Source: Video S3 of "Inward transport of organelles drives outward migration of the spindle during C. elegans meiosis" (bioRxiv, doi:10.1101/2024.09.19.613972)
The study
The authors film female meiosis inside living, anaesthetised adult C. elegans hermaphrodites and test how kinesin-1 and organelles such as mitochondria and yolk granules relate to the position of the meiotic spindle. One of their tools is a two-part system designed to attach kinesin motor domains to mitochondria using blue light.

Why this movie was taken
It shows a strain carrying only the mitochondrial half of that system, without its motor partner. The worm is unc-116(g-null): it lacks kinesin-1 heavy chain in the germline but is rescued in the body. Cyan is TOMM-20::GFP::SSPB, a mitochondrial outer membrane protein; red is tubulin (mKate::tubulin), which marks the spindle. There is one panel, with both colours merged. Meiosis I is filmed in utero, in a single focal plane on a spinning disk confocal, with focus adjusted by hand. Frames are 5 s apart; the printed clock (min:s) runs from 00:00 to 33:15. Scale bar 10 µm.

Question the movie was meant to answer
Where are the mitochondria and the spindle within the cell in this strain, and do their positions change over time?

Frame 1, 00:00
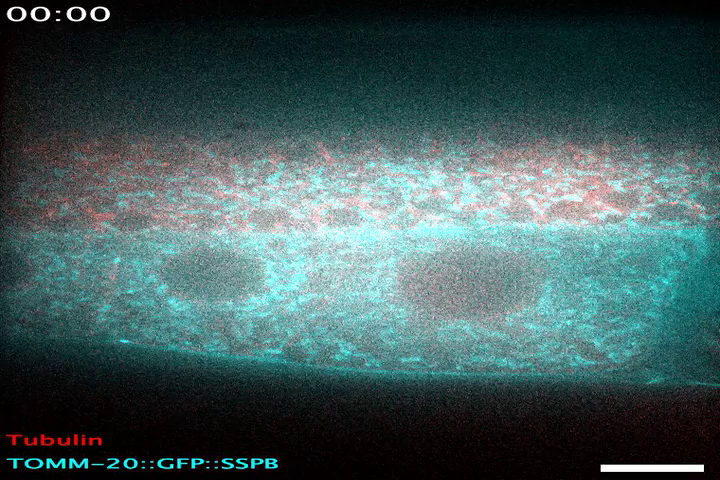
This is the germline of a living hermaphrodite, shortly before an oocyte's first meiotic division. The two large dark ovals are probably intact nuclei of neighbouring proximal oocytes, since they exclude TOMM-20-labelled mitochondria and are about 9-14 µm long. The strip alongside, with its small nuclei and mixed mitochondria and tubulin, is probably the distal gonad arm.

Normally the oldest oocyte breaks down its nuclear envelope, is squeezed into the spermatheca, is fertilized, and builds an acentrosomal spindle. That spindle must sit at the cortex so that surplus chromosomes go into tiny polar bodies. In earlier work, kinesin-1 moves the nucleus toward the cortex away from the spermatheca, then, around ovulation, packs yolk granules and mitochondria inward while the spindle moves outward; dynein can bring the spindle to the cortex later (PMC13692239).

This germline lacks kinesin-1 heavy chain, and its mitochondria carry the SSPB tag without a motor partner. The movie therefore tests where organelles and spindle lie when no motor can be recruited.

No spindle has formed yet. Both nuclei are set back from the lower oocyte surface, and mitochondria fill the cytoplasm almost to that surface. Packing normally comes later, so this even spread is the starting state and not yet a sign of failed transport.

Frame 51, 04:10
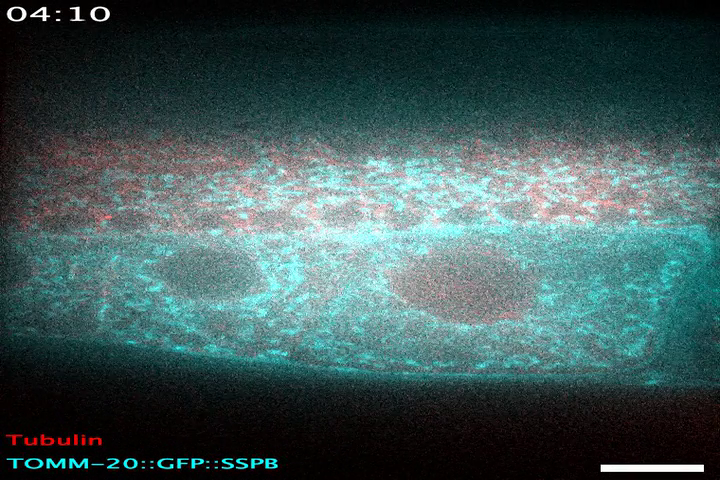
The oocyte with the larger nucleus appears to be approaching nuclear envelope breakdown, ahead of its neighbour. Its nucleus gradually gains tubulin signal relative to its surroundings, from about 1.2 to 1.35 times the neighbouring nucleus, with a slightly stronger patch on the lower edge by 04:10, while the smaller nucleus stays comparatively tubulin-poor. That neighbour serves as an internal comparison, making bleaching or a general focus change an unlikely cause. Probably the envelope is becoming permeable and soluble tubulin is entering. Mitochondria still stop at a clear oval boundary, so large organelles remain excluded and no spindle is visible.

Neither nucleus moves convincingly toward the cortex; both shift only slightly. The larger one still lies about 6-7 µm from the lower surface, and mitochondria persist in that gap and near the cortex, with no progressive inward packing. This nucleus lies much closer, 2-3 µm, to the oocyte surface facing the distal arm. In wild type the nucleus usually migrates toward the cortex away from the spermatheca (PMC13692239), so the distances to the two flanks do not by themselves show a positioning failure.

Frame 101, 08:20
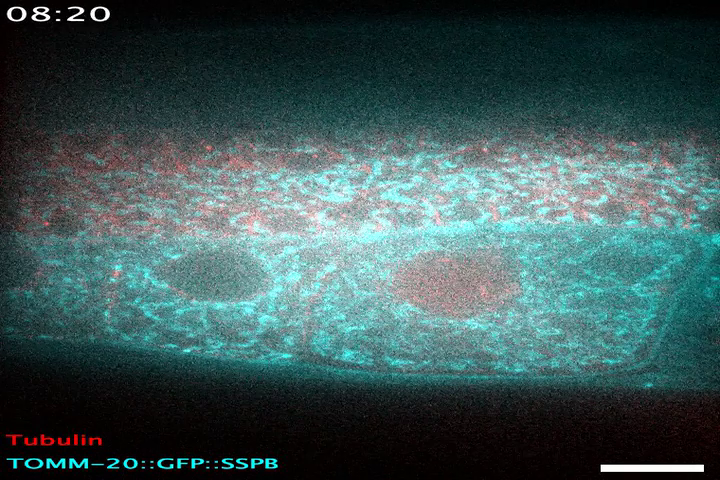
The leading oocyte is now probably in nuclear envelope breakdown. Tubulin becomes clearly enriched in its nuclear region, to about 1.6 times the surrounding cytoplasm, and the region shrinks from about 14 to 12 µm long, mostly after 06:55. The neighbouring nucleus stays tubulin-poor and does not shrink, so bleaching or a large focus shift is unlikely to explain both changes, although a small focus change could exaggerate the shrinkage. Tubulin is probably entering through a leaky envelope. In other work, soluble tubulin concentrates there without needing to bind anything, because organelles crowd it out of the cytoplasm (PMC11222656). By 08:20 it looks grainy, with small brighter patches that may be early microtubule assembly, but there is no bipolar spindle.

Mitochondria follow the shrinking boundary yet stay outside it, so something still excludes large organelles, probably the ER sheets that wrap this volume in other work.

The nuclear region contracts nearly in place, about 3 µm from the surface facing the distal arm, 7 µm from the opposite one and 6-7 µm from the boundary with the trailing neighbour. It has thus not reached the cortex farthest from the spermatheca. Mitochondria remain beside the far flank, with no inward packing. The oocyte has not been ovulated.

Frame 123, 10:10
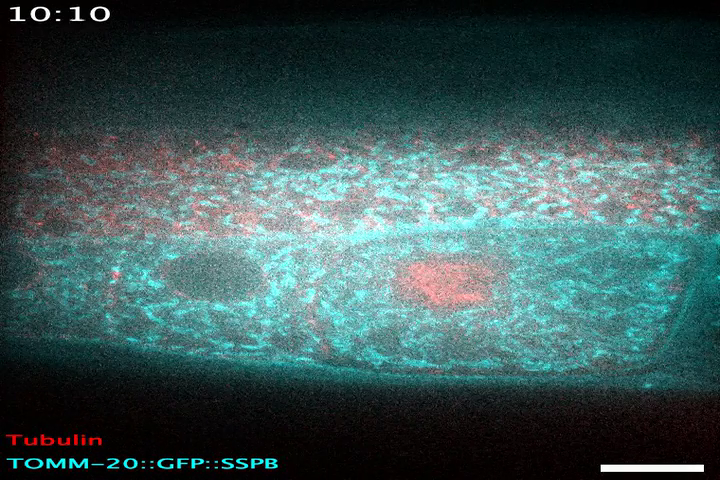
The leading oocyte has begun building its acentrosomal spindle, confirming nuclear envelope breakdown and supporting the reading of the grainy tubulin at 08:20 as early assembly. By 08:30-08:35, long curved microtubule bundles cross the nuclear region. They thicken and rearrange into a crisscross network by 09:15-09:50, then become a dense, irregular mass about 9 by 6 µm by 10:10. The neighbouring nucleus remains tubulin-poor.

In other work, C. elegans oocyte microtubules first form a cage-like array beside the disassembling envelope, before motors and crosslinkers sort it into poles. That probably explains this sequence, though a single plane may miss bundles moving in depth. No bipolar axis is clear yet.

Assembly starts without germline kinesin-1 heavy chain, but the mass stays inside the former nuclear area, short of both flanking surfaces, with no clear cortical movement. Mitochondria still surround the area, leaving a pale margin around the mass, and persist along the opposite cortex. The oocyte remains unovulated.

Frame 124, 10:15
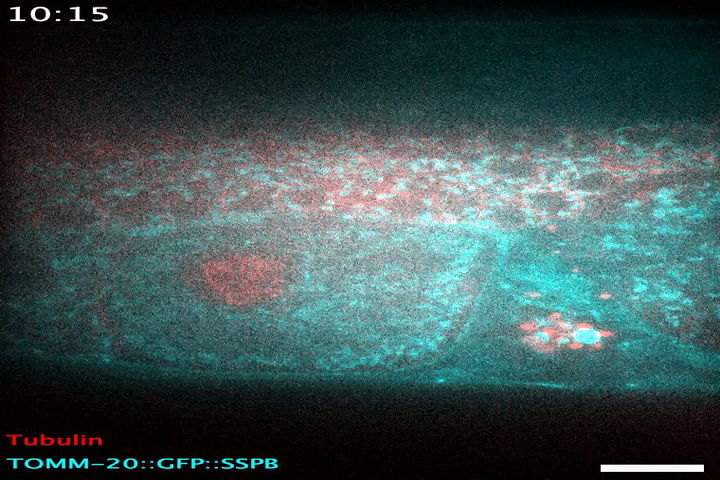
The oocyte has not been ovulated in these 5 s. The operator has re-aimed the stage by about 19 µm, so the whole gonad shifts and the sleeping neighbour oocyte leaves view. The tubulin mass keeps its place within its own cell, about 13 µm from the boundary with that neighbour and 23 µm from the rounded leading end. It remains an irregular network with no clear poles, still nearer the surface facing the distal arm.

Tissue ahead of the oocyte is now visible, probably the spermatheca it must enter. The cluster of bright tubulin- and TOMM-20-channel bodies there could be sperm-related material, debris or autofluorescence. The mitochondria-rich cell beyond may be an already ovulated oocyte or embryo.

Mitochondria line the leading cortex and still surround the mass, so inward packing has not begun; in other work it starts just before fertilization, so the coming ovulation is the real test. Their fainter, smoother look near the mass probably reflects the new focus and illumination, not dispersal.

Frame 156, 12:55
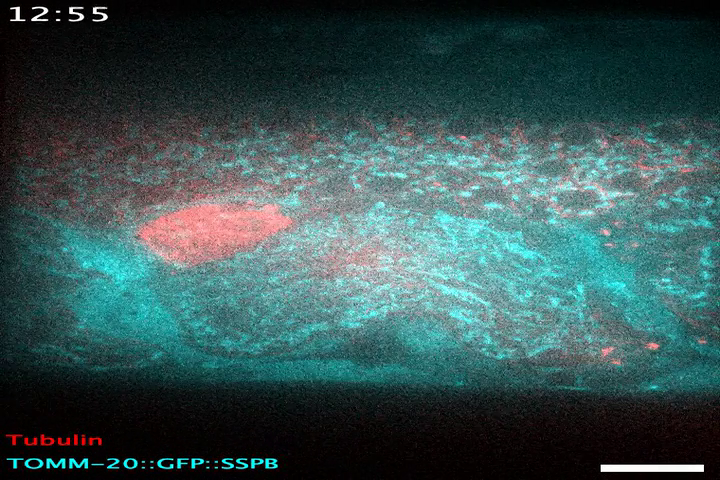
The oocyte is now probably being ovulated, while its young spindle compacts. Up to 12:00 the oocyte stays nearly in place as the tubulin mass condenses from about 9 µm to 7 µm long, briefly with a brighter rim around a dimmer core near 11:10, which fits continued microtubule sorting. No bipolar axis is clear.

From about 11:50, smooth tissue, probably contracting gonadal sheath, indents the trailing end. After 12:30 the leading end surges several micrometres forward, and the tubulin-rich cluster ahead is displaced and scattered, supporting a spermathecal location. Mitochondria become aligned in streaks, probably sheared as the cell squeezes through, and still reach the cortex.

The spindle is probably the faint, defocused tubulin patch inside the oocyte, carried forward with the cytoplasm; cortical arrival cannot be judged. The intense tubulin body behind it, about 15 µm long, is separate: it appears as a thin band along the oocyte's surface from about 12:20 and thickens quickly, while the spindle is still visible inside the cell. Its identity is uncertain, and it should not be read as a spindle at the cortex.

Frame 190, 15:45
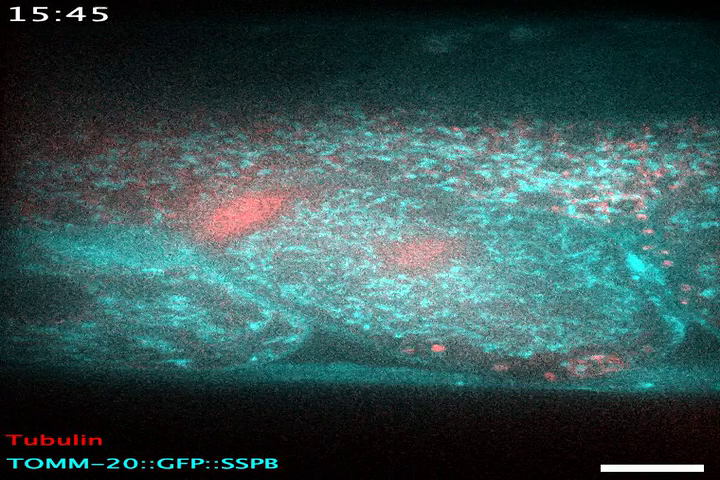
The oocyte has largely finished its forward surge and is settling, probably inside the spermatheca. By 13:25 its tubulin patch has advanced about 5 µm, then it barely moves. The mitochondrial streaks gradually lose their alignment, as expected if squeezing eased. Behind the oocyte, smooth sheath-like tissue thins from a block to a strip, and the rounded end of what is probably the next oocyte occupies the space. The tubulin-bright bodies spread back along the ovulated cell's flank, probably as it displaces luminal material.

The patch, about 8 by 5-6 µm, is probably the meiosis I spindle. It lies roughly 7 µm from the nearer flank and 11 µm from the other, with mitochondria on all sides and some still near the cortex. Ovulation therefore carried it forward without delivering it to the cortex in this plane, and no inward packing of mitochondria is evident. Poles are unresolved because it is blurred.

The intense tubulin body persists beside the trailing end, now shorter and hazier, probably partly from refocusing; its identity remains unknown.

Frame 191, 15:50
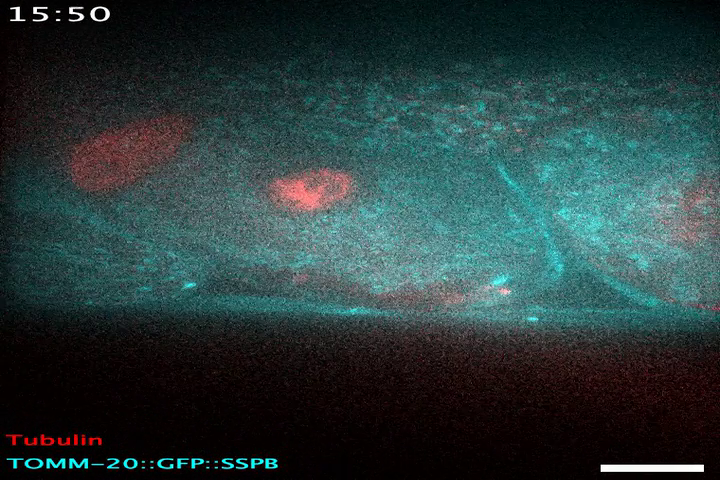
The oocyte itself probably did not move in these 5 s: the stage and focus were changed, and the spindle, the second tubulin body and the boundary ahead shift together by roughly 13-14 µm. The new plane confirms that the central tubulin patch is the meiosis I spindle. Its microtubules form an uneven array about 8 by 5-6 µm, dense at the trailing side, with a thin curved rim around a dimmer core at the leading side. That core is probably where chromosomes exclude tubulin. No two clear poles are visible, so the spindle may still be sorting its microtubules, or its axis may be tilted through the plane.

The spindle still lies about 9 µm from the nearest clearly visible flank, with mitochondria in between, so neither cortical arrival nor inward packing is evident. The smoother mitochondrial signal probably reflects the focus change.

The second body now looks evenly filled, fibreless and sharply bounded, about 13 by 7 µm, suggesting a nucleus rather than a spindle. Beyond the boundary ahead, a neighbouring cell, probably an embryo, contains hazy tubulin.

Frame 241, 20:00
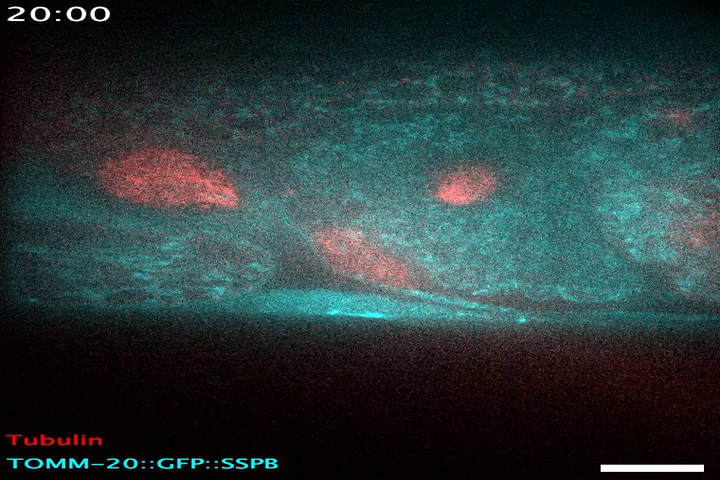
The fertilizable cell, by now probably a zygote still in meiosis, leaves the spermatheca for the uterus. From 15:50 to 17:15 it barely advances. The thin TOMM-20-labelled partition ahead, probably the spermatheca-uterine valve, then disappears from this plane, and by 17:55 the cell abuts the neighbouring embryo. The spindle travels about 13 µm between 17:15 and 18:35, then nearly stops. Surrounding tissue stays put, so this is passive transport with the cell, not spindle migration.

The spindle reorganizes meanwhile: rounded dim cores framed by microtubules, probably chromosomes excluding tubulin, are clear through 18:35. By 20:00 it is a compact array about 6 µm long, brighter at one end. Maturation or metaphase shortening could explain this, but so could tilt or refocusing.

The spindle remains deep inside, about 9 µm from the nearest visible cortex, with mitochondria all around it and near the periphery. In wild type the spindle is at a mitochondria-free cortex by metaphase I (PMC13692239), so both spread mitochondria and a deep spindle now fit loss of kinesin-1 transport.

Two large tubulin-rich bodies now lie behind and beside the cell. Their fibrous, tapering form weakens the earlier nucleus reading; deformed somatic gonad cells are possible.

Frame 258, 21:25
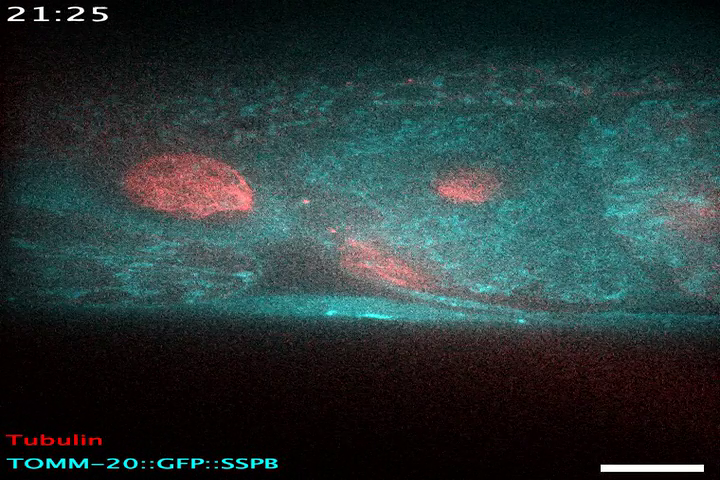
The meiotic zygote now rests in the uterus, and its spindle holds position deep in the cytoplasm. Over these 85 s the spindle centre shifts by well under 1 µm and stays roughly 9 µm from the nearest visible cortex, with TOMM-20-labelled mitochondria on every side and out to the periphery. This supports the earlier reading that its previous advance was passive transport, and neither cortical migration nor inward packing has begun.

The spindle stays 6-7 µm long. Its end-weighted brightness gives way to a flatter, more even band, which could reflect a slight turn, microtubule rearrangement or focus drift. There is no sign of anaphase separation.

Outside the zygote, the large tubulin-rich body behind it creeps about 2 µm toward it and rounds from a tapered, fibrous form into a sharper oval. The second body shifts similarly but less. They are probably deformed somatic cells recovering after the zygote's passage, though focus may contribute. The small tubulin-bright dots between them are unidentified.

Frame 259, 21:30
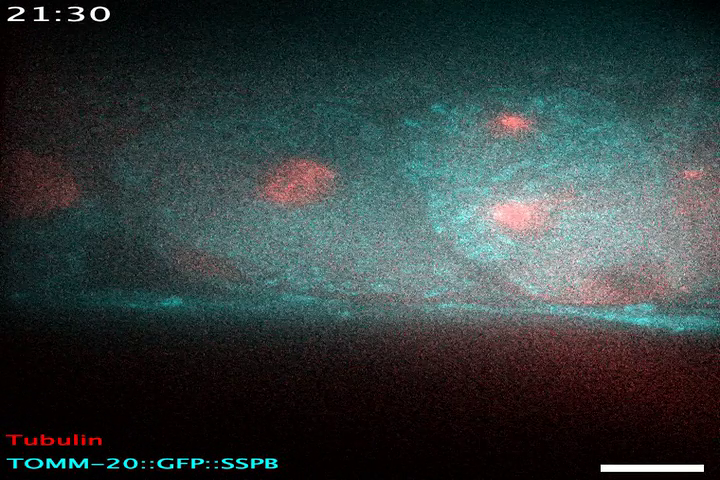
The meiotic zygote probably did not move in these 5 s. Its spindle, the large tubulin-rich body behind it and the boundary with the neighbour all shift together by about 16-17 µm, as expected from re-aiming the stage. The spindle is still deep in the cytoplasm, about 8 µm from the nearest visible cortex, with no cortical arrival. It now looks broader, about 8 by 6 µm, with mottled tubulin around dimmer spots. A new focal plane probably explains this better than rapid remodelling, and there is no sign of anaphase. TOMM-20 looks smoother around the spindle but still reaches the periphery, so this is not evidence of mitochondrial redistribution.

The neighbouring cell's hazy tubulin now resolves into a compact central body and a star-shaped focus nearer its edge. The focus resembles a centrosomal aster, supporting the view that the neighbour is an older, probably post-meiotic embryo. It should not be confused with the acentrosomal meiotic spindle being followed; the compact body's identity remains uncertain.

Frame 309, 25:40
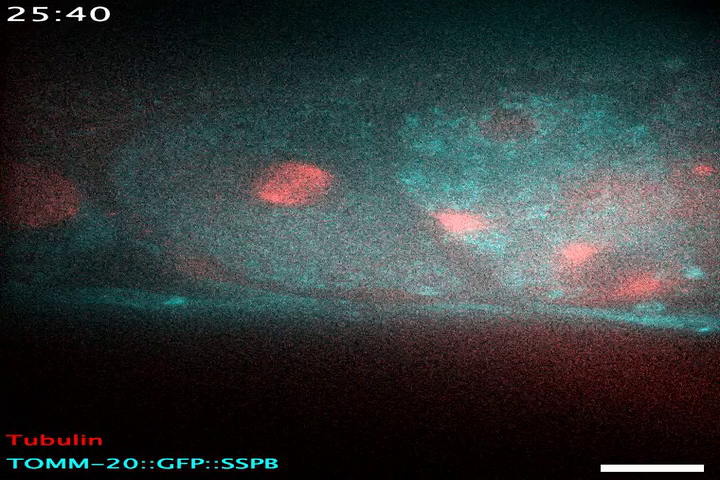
The meiotic zygote keeps its spindle parked deep in the cytoplasm for another four minutes. The spindle centre shifts by less than 1 µm and stays about 7 µm or more from the visible cortex. TOMM-20-labelled mitochondria still lie on all sides, with no inward packing. The array remains about 8 by 6 µm and unseparated, lying obliquely, but its tubulin brightens by about half from 22:00, fills it more evenly and hides the dim chromosome-like cores, probably from continued microtubule assembly and sorting or slight focus drift. In other work, dynein brings such spindles to the cortex late, as the spindle starts to shorten near anaphase (PMC13692239), so this spindle may not yet have received that signal.

The neighbouring embryo is far more active. Its aster-like focus becomes intense by 22:55, staying roughly round, then fades into a dim, mitochondria-free oval by 25:00. Its central body moves about 5 µm to the boundary with the zygote and tapers, while another tubulin focus becomes clear deeper in from 23:35. This probably reflects mitotic poles moving and disassembling, although structures leaving the plane could contribute, and it supports the post-meiotic reading.

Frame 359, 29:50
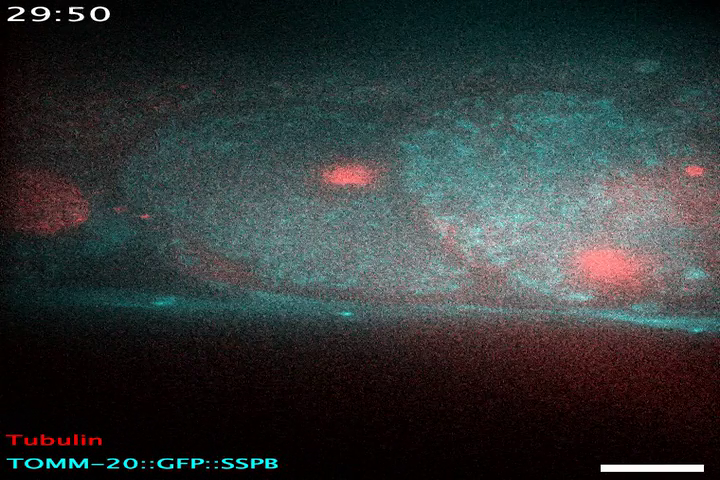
The meiosis I spindle now moves toward the cortex for the first time. It holds still until about 26:30, creeps toward the zygote end facing the neighbouring embryo, then covers about 3 µm between 28:15 and 29:10 before slowing. The total is about 6 µm. The embryo boundary stays put, so this is movement through the cytoplasm, unlike the earlier passive carriage. By 29:50 the spindle is 2-3 µm short of that boundary.

It remodels as it starts to move. The oblique array, about 8 by 6 µm, brightens and by 27:25 is nearly round, about 6.5 by 6 µm, with two dim areas, probably chromosomes; from 28:15 it is a bright barrel about 7 by 5 µm, its long axis along its path. This could be shortening and turning, or a tilt seen in one plane. In other work, spindle shortening at the approach to anaphase goes with dynein recruitment, rotation and late movement to the cortex without kinesin-1 (PMC13692239), so that pathway is probably acting here. From 29:20 the barrel becomes smaller and hazier while mitochondria around it stay sharp, so the spindle is shrinking or leaving the plane; chromosome separation is not visible.

TOMM-20-labelled mitochondria still reach the periphery, so the spindle moves without obvious inward packing. In the embryo, the boundary tubulin body fades and the deeper foci give way to one rounded mass, probably cell-cycle remodelling.

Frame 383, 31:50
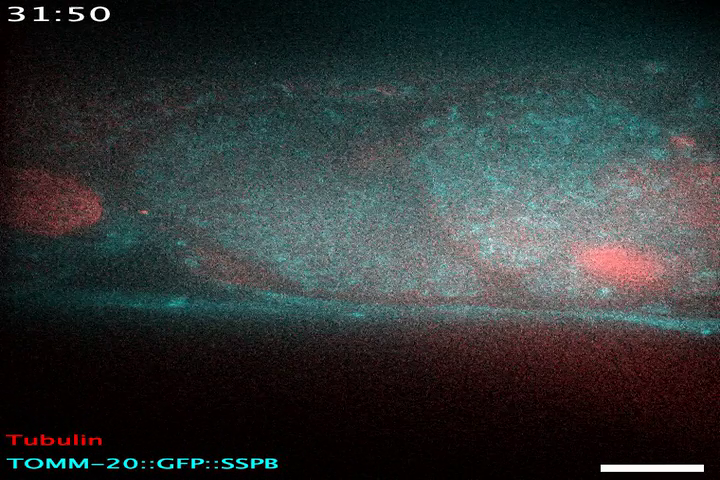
The meiosis I spindle makes a further approach to the cortex and then mostly leaves the imaged plane. At 30:10 it is still a compact body at the zygote end facing the embryo. By 30:30 only a broad, dim tubulin patch remains, close to that boundary, and it fades further by 31:50. After allowing for a tissue drift of about 1 µm, the patch moves about 3 µm between 29:50 and 30:55, toward the embryo and the flank beside the distal arm, and then stands still.

Tubulin brightness falls by about two thirds within 20 s (30:15-30:35), while the mitochondrial pattern around it keeps its sharpness and the embryo's tubulin stays bright. Bleaching or a lost focus therefore does not explain it. Most likely the spindle itself moved or tipped in depth, perhaps toward cortex above or below this plane; anaphase loss of microtubules, known from other work, could contribute. Cortical contact and chromosome separation are not shown.

TOMM-20-labelled mitochondria still reach the zygote's periphery, without inward packing.

In the embryo, the rounded tubulin mass becomes elongated and turns its long axis between about 31:25 and 31:50 with no focus change. It is probably a mitotic spindle turning or elongating.

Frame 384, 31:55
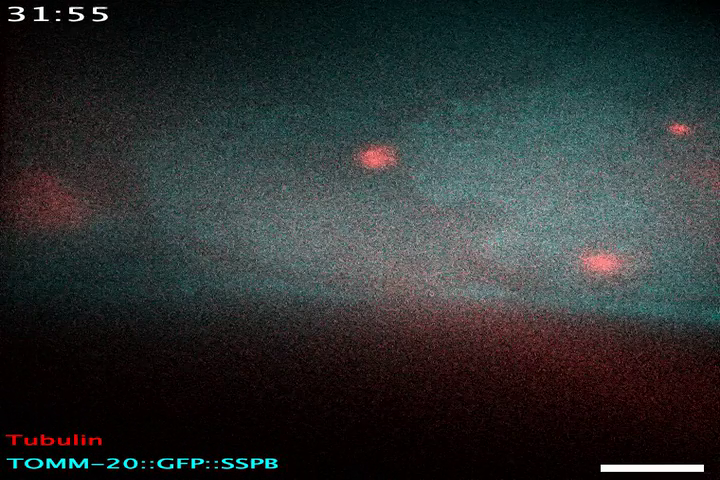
The meiosis I spindle is still intact and lies close to the zygote end facing the embryo. It reappears as a compact, bright tubulin body within about 0.5 µm of the dim patch seen at 31:50. Reappearance within 5 s, as every structure changes sharpness together, shows that the operator followed it to a new focal plane. Since mitochondria had stayed sharp while it faded, the spindle had itself moved in depth, so its late travel is larger than the in-plane path.

The spindle is now about 4 by 3.5 µm, against about 7 by 5 µm at 29:05, and its near edge is roughly 2 µm from the blurred embryo boundary. In other work, spindles shorten as anaphase begins while dynein draws them to the cortex (PMC13692239), which would fit, but a partial or end-on section could look the same. Neither cortical contact nor chromosome separation is shown; cortex above or below is out of view.

TOMM-20 is smoothed everywhere by the new plane, so it says nothing new about mitochondrial packing. The embryo's tubulin mass shrinks to a small core with a faint halo, probably another slice through its spindle.

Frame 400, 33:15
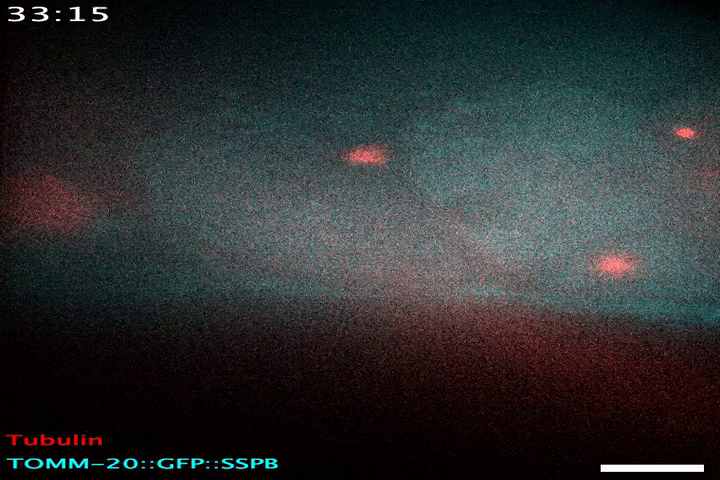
The meiosis I spindle stays intact near the zygote end facing the embryo, but it no longer advances. It slips back gradually by about 1 µm, which widens its gap to the blurred embryo boundary to roughly 2-3 µm, while neighbouring structures do not share this drift. It also flattens slightly, staying about 4 µm long. The late pull may have paused, or a slight tilt or zygote movement may contribute. Cortical contact and chromosome separation remain unseen as the movie ends.

The embryo's tubulin body shifts to and fro by up to about 3 µm within 10-15 s, most clearly from 32:10 to 32:35, while a small tubulin spot nearby stays still. This resembles the mitotic spindle rocking that cortical dynein drives in other work.

TOMM-20 remains spread through the zygote. Across the movie, tagged mitochondria without the motor partner never visibly packed inward; the spindle stayed deep until about 26:20, then moved late toward the cortex.

